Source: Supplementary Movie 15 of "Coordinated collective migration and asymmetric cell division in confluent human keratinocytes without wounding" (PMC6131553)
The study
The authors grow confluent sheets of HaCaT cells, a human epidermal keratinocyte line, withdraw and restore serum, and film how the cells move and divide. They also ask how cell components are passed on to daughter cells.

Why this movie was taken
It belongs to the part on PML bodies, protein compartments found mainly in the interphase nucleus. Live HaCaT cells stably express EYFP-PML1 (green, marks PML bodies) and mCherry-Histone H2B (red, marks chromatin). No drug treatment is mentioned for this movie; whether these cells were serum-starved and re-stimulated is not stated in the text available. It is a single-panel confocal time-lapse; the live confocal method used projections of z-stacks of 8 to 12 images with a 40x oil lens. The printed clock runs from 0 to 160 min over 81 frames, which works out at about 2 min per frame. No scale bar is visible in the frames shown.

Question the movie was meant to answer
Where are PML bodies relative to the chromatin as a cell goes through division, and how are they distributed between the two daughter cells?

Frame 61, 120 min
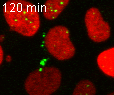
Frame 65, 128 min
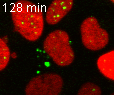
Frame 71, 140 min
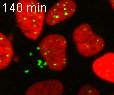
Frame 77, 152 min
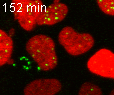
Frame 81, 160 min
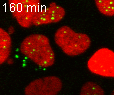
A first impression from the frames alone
Sister nuclei start rebuilding PML bodies at about the same time, but only the aggregate-bearing daughter keeps gaining. Frames: faint nuclear foci appear in both daughters from about 114-116 min. The far nucleus then levels off at about four foci, while the nucleus beside the aggregates shows about eight to ten that keep brightening to 160 min, as its cytoplasmic bodies fragment. Inference: initiation may use protein shared by both daughters, while later growth may draw on inherited aggregates. This would make two sister cells start G1 with different nuclear PML content. Established knowledge: other work proposes recycling of cytoplasmic PML into the nucleus. No transfer is shown here, and depth, tilt and one-pair sampling remain open.

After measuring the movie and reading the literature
Sister nuclei rebuild PML bodies unequally
In the one skin-cell division filmed, both daughter nuclei began rebuilding PML bodies at about the same time, but the daughter that had inherited the mother's leftover PML clumps gained far more, ending roughly threefold ahead after 45 minutes; the cause was not tested.

This is one sister pair in one movie, and the tests that would show transfer (photoconversion, import or synthesis block) cannot be run on it. What is seen is confirmed; the cause is not.

PML bodies leave the nucleus at division and clump in the cytoplasm; here essentially all end in one daughter. Does that change how the two nuclei rebuild their bodies?

I tracked both nuclei by H2B. Foci begin in both at 114-116 min, and for 16 min they grow alike, at 18 and 26 units per min. From about 132-140 min they part. Over frames 66-81 the nucleus beside the aggregates gains 57 units per min and its sister 7. The sister does not stop entirely over that window (p=0.026), though its last ten frames are flat (p=0.35). At 160 min punctate signal is 2758 against 796, with 11 spots against 4.

These are projections, so clumps could overlie the near nucleus. Removing 5 px of rim lowers the final ratio to 2.6 (1167 against 443), delays the lead to frame 71 and leaves one late frame near parity (522 against 448). So the rim matters, but the late difference survives. Near foci also move with their nucleus (1.08 px residual), as far foci do (0.95) and cytoplasmic bodies do not (2.73). Bleed-through would act the other way.

Import from remnants fits what the source and the authors' review argue. My cytoplasmic measurements do not settle it: a wide zone loses signal late, roughly as the nucleus gains; a narrower one shows no net loss; the cell total drifts slightly up; and aggregates are clipped. Unequal synthesis or import remains open.

The source counts cytoplasmic remnants, and Fig. 5e stops before nuclear foci appear. Yet Fig. 5a draws about four bodies in the remnant-rich nucleus and two in the poor one, and the fixed asymmetric pair in Fig. 5b looks the same way. The end state is thus drawn but, in what I read, not stated or measured. Supplementary Fig. 8 also ends too early. Reviews already credit both remnants and soluble protein as sources. Chen 2008 could not be opened and Dellaire 2006 was seen only through reviews.

What is left as new is small: the timing in one pair, a near-shared start followed by mostly one-sided growth to about 2.6-3.5-fold. Photoconverting the aggregates and following many asymmetric pairs would decide the cause.

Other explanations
1. Unequal synthesis, import rate or G1 progress, unrelated to the remnants: about 0.18. For: one pair, no perturbation, near-cell punctate total drifts up. Against: same onset, similar final areas (712 vs 665 px). Untested.
2. Remnants above, below or at the rim of the near nucleus counted as nuclear: about 0.10 as main cause, probable minor contributor. For: z-projection of 8-12 slices; ratio falls with erosion; early divergence is peripheral; 13% of near interior spots shift more than 2.5 px versus 7% in the far nucleus. Against: 1167 vs 443 at 5 px and overall co-motion.
3. Focus, bleaching, display or bleed-through: about 0.07. Against: sisters share frames; the far nucleus is redder (160 vs 145) yet less green; its foci do not fade; no duplicated frames. Not excluded: a depth or tilt difference between sisters. Neighbouring nuclei are a weak control because totals change with cropping and merging.
4. Far-cell remnants outside the frame: unlikely. As the field drifts its surroundings come into view and are empty.

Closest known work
NEAREST OPENED: PMC6721746, authors' review 'PML Bodies in Mitosis'. Same: remnants recycled into nuclei, new nuclear bodies formed de novo, asymmetric inheritance in keratinocytes. Differs: no sister-by-sister nuclear time course in the passages read.
PMC6131553, source (opened): same asymmetry and recycling premise; unequal nuclei drawn in Fig. 5a; no nuclear kinetics found.
PMC5980967, review (opened): says Chen et al. 2008 found G1 bodies arising both from trapped mitotic accumulations and de novo, suggesting soluble PML as a second source. The two-source idea is known.
PMC2998510 (opened): remnants derive from post-mitotic PML bodies; no sister comparison. PMC2854101 (opened): no match for mitosis terms.
Not readable: PMC2441680, Chen 2008. Dellaire 2006 only through reviews. Searches for unequal nuclear PML in sisters found none.
LEFT AS NEW: only the measured kinetics in one pair, namely near-shared start, then divergence to about 2.6-3.5-fold.

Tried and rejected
Tested: rim contamination (erosion 1-5 px, a check: lowers the ratio to 2.6 and delays the divergence, does not abolish it); remnants lying over the nucleus (co-motion, a check: not the main cause); red bleed-through and nuclear size (wrong direction, too small); duplicated frames (none); far-cell remnants (absent).
Dropped: mass balance, because aggregates clip and the two cytoplasmic measures disagree; neighbouring nuclei as bleaching controls, because cropped or merging; dim nucleoplasmic green (8.46 vs 6.81 at frame 81), too close to the floor.

